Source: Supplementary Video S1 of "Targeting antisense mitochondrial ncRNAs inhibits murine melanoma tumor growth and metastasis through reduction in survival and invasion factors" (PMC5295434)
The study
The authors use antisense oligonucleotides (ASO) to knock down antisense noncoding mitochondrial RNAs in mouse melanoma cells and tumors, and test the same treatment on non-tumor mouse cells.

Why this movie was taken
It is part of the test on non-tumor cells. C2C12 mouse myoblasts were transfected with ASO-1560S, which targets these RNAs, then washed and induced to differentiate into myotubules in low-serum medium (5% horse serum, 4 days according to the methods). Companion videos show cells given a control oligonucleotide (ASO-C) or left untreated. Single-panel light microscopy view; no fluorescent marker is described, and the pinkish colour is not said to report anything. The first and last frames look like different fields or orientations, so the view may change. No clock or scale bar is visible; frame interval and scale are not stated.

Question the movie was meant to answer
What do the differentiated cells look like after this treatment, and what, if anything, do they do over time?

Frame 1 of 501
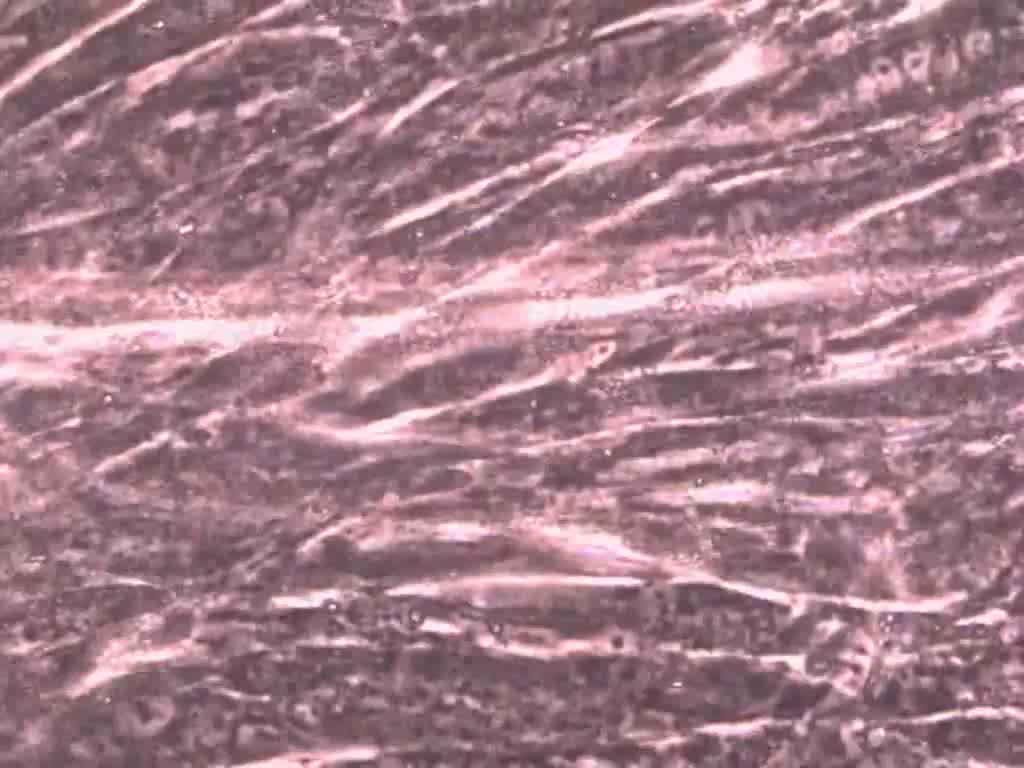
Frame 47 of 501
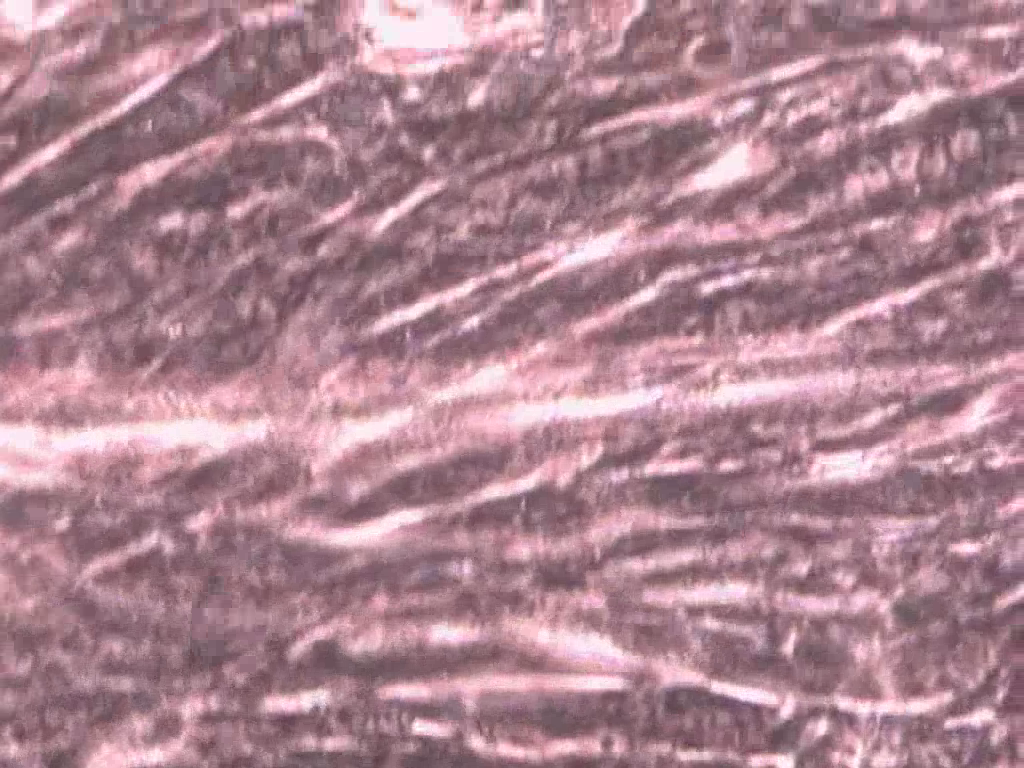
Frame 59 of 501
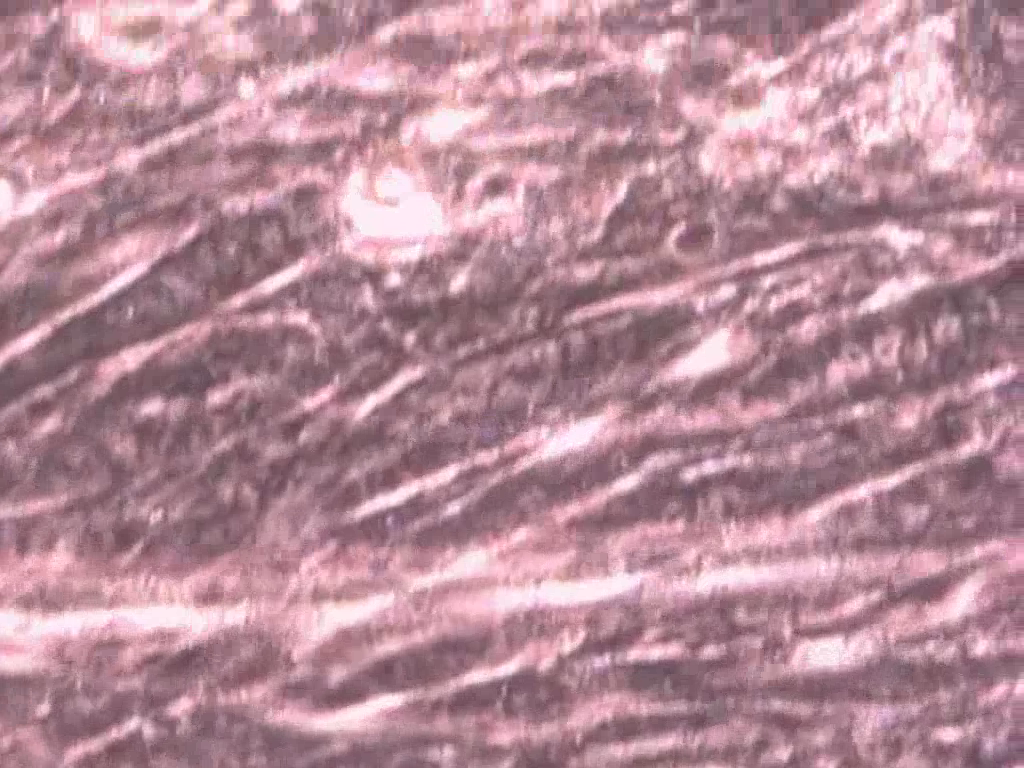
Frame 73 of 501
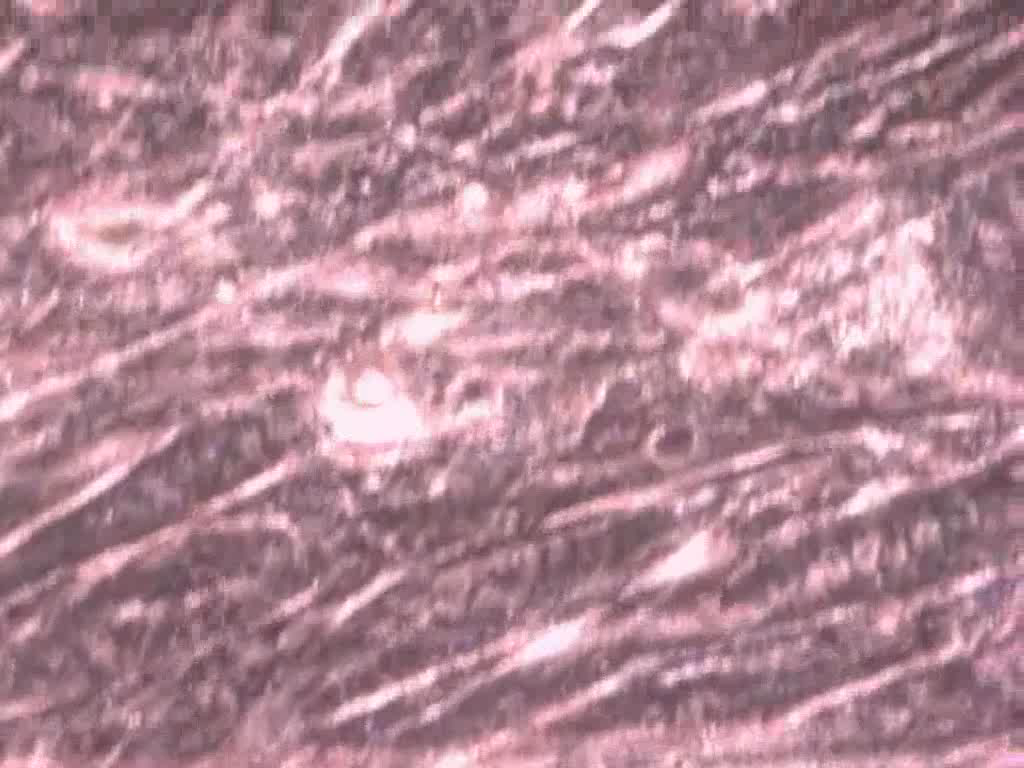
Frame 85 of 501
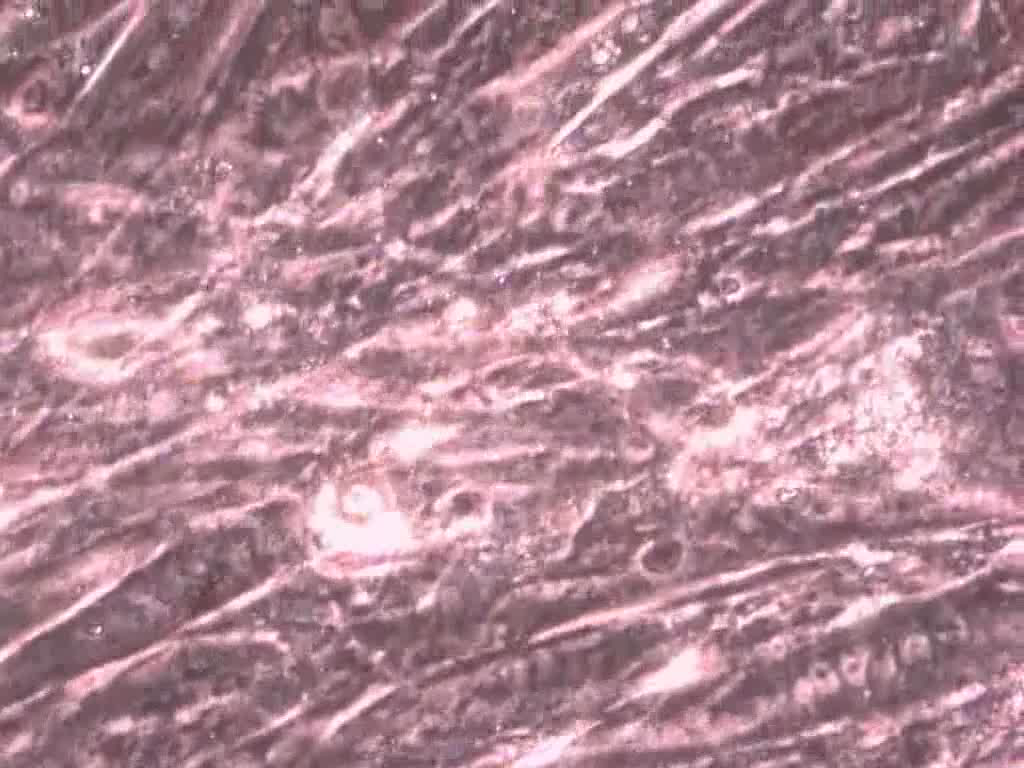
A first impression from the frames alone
One beat rhythm seems to be shared across separate regions of the culture. Frames: the notes record about 55 beats at a nearly fixed spacing of about nine frames, and the rhythm continues through pans into new regions, including the fast sweep at 145. Moving parts within a field start within about a frame of each other. Knowledge: neighbouring skeletal myotubes often twitch at their own rates, because mature skeletal muscle, unlike heart, is not extensively coupled by gap junctions. Inference: a common rhythm over distant regions would need residual electrical coupling, mechanical entrainment through the sheet, one dominant contractor dragging the rest, or an undescribed pacing stimulus. At an assumed 30 frames per second the rate is about three per second. The companion movies beat at a similar spacing, so this need not be an ASO effect.

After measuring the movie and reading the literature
One twitch rhythm shared across cultured muscle sheets
In three films of lab-grown mouse muscle, nearly every moving patch in each steady view twitches to one shared beat, and in the two films where the camera travels the beat carries on; what keeps them in time (cell-to-cell links, simple pulling, or an unmentioned stimulator) is untested.

Cause first: the tests that would settle it (calcium or voltage imaging, gap-junction block, blebbistatin, stimulation records) cannot be run here. What follows separates the motion seen from its untested mechanism.

Seen: these muscle sheets twitch, and each field has one beat. After drift filtering, 869 of 869 moving blocks in five main windows follow the common waveform, as do 77 of 77 in one companion and 493 of 494 in the other. Before that filtering many blocks, especially in other3, did not; their departure was slow drift. Blocks are neighbours, so the counts are not independent samples, and slow rhythms are filtered away. Lags are below one frame, but repeated frames limit timing to about one frame. A second rhythm in one main patch would have shown from about 0.1-0.2 half-pixels.

Across the main movie, 50 accepted beats index as 55 at 9.03 frames, five inferred in three gaps. Random phase at the gaps fits as well in 4% of trials. That supports one continuing rhythm, with modest weight on the fast sweep at 145.

Not all tissue takes part. In the fixed companion only 2 of 48 blocks in the bottom rows follow, with little motion, against 80 of 80 in the top rows. Opposed movement that excludes simple shake is strong in one of five main windows; the others show uneven speeds.

Inferred: spontaneous twitching by a few linked groups, plus drag through the sheet. Shortening patches occur in 3 of 5 main windows and never in rest-frame nulls, but 2 of 5 have none, and shortening need not be active. Drag from one contractor alone remains possible.

Against my first reading, main and other3 are more clock-like than any of 4,000 shuffles. A steady pacemaker with jittery detection would also do this, so it does not prove outside pacing; other2 shows no such excess. C2C12 can be nearly silent unstimulated. I therefore raise pacing to about a quarter.

The paper reports contraction as normal in all three conditions. Supplementary Figure S3, opened, shows only stills; Figure 2 shows viability. It does not describe rhythm. Both controls beat likewise, so no treatment effect is indicated, with one movie each.

Shared spontaneous firing over 0.8 mm was recorded in rat myotubes, and differentiating C2C12 are dye coupled. What remains new is a measured common beat in C2C12 movies: a modest new case of a known kind.

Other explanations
1. Mechanical drag from one dominant contractor alone, about 20%. For: near-zero lags, one-directional motion in 4 of 5 main windows, 2 of 5 without a shortening patch. Against: rhythm persists over several field heights of travel and shortening occurs in separate fields; not decisive.
2. Undescribed electrical pacing, about 25%, raised on checking. For: in main and other3 the beat trains are more clock-like than shuffled intervals (residual 0.80 versus 5th percentile 1.12, and 0.64 versus 1.04; 0 of 4,000 shuffles as low in each). This corrects my earlier statement that there was no sign of a clock, which rested on other2 alone. Periods are similar in three dishes (9.03, about 10.0, 9.77), and PMC10640616 calls C2C12 spontaneous activity negligible. Against: other2 is not clock-like by the same test (p = 0.28); periods differ by about 10%; the lower part of other2 is almost still, though unresponsive tubes could explain that; searched passages mention no stimulation. The clock test is weak: detection jitter around any steady pacemaker, biological included, also beats shuffling.
3. Shake, frame repeats or sampling: about 5%. Opposed motion in one main field, uneven speeds, the near-still part of other2, and a period unlike the 5-frame repeats argue against it. A rigid share of the motion in the one-directional fields is not excluded.
4. ASO effect: no support; both companions do the same, n = 1 movie per condition.

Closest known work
Nearest: PMC5095645 (opened in passages). Neuron-free primary rat myotubes fire concomitant spontaneous bursts over 0.8 mm; some spikes near-synchronous, some propagating at 150-200 cm/s; authors suggest electrical interconnection, possibly through unfinished fusion. Same: shared spontaneous activity across many myotubes. Differs: rat, electrical recording, bursts. Left as new: measured shared motion with a steady beat in C2C12, in three movies; the electrical cause is not shown here.
PMC3534077 (opened in passages): a few day-5 C2C12 myotubes contract spontaneously; most contract in step only with 1 Hz pulses.
PMC10640616 (opened in passages): negligible spontaneous activity in C2C12; light or electric pacing follows better at lower frequency.
PMC5457768 (opened in passages): connexin 43 and dye coupling in differentiating C2C12 to 48 h; no contraction.
PMC6555731 (opened in passages): C2C12 can contract spontaneously after extended differentiation.
PMC7712960 (opened in passages): human iPSC myotubes contract spontaneously, and synchronously with electrical stimulation.
PMC3441610 (opened in passages): nothing relevant found.

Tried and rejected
Raw frame differences were swamped by panning, replaced by local motion after travel removal. Peak picking on the leading mode gave false 19-27 frame intervals in drifting windows. The first main fit with missed and spurious peaks had residual 2.53 frames after 152; indexing whole periods gave 0.80, with the freedom noted above. Other-movie windows first seemed to contain non-followers; drift filtering left 1 of 494 in other3. Longer apparent periods (about 12-46 frames) in other2's lower blocks are at low amplitude and not taken as a rhythm, but not proved to be noise. Strain maps do not separate active from dragged tissue. My earlier claims that all four rigid-motion windows supported non-rigid motion equally, and that no clock was evident, were narrowed. Absolute rate and distance cannot be set: no clock or scale bar.

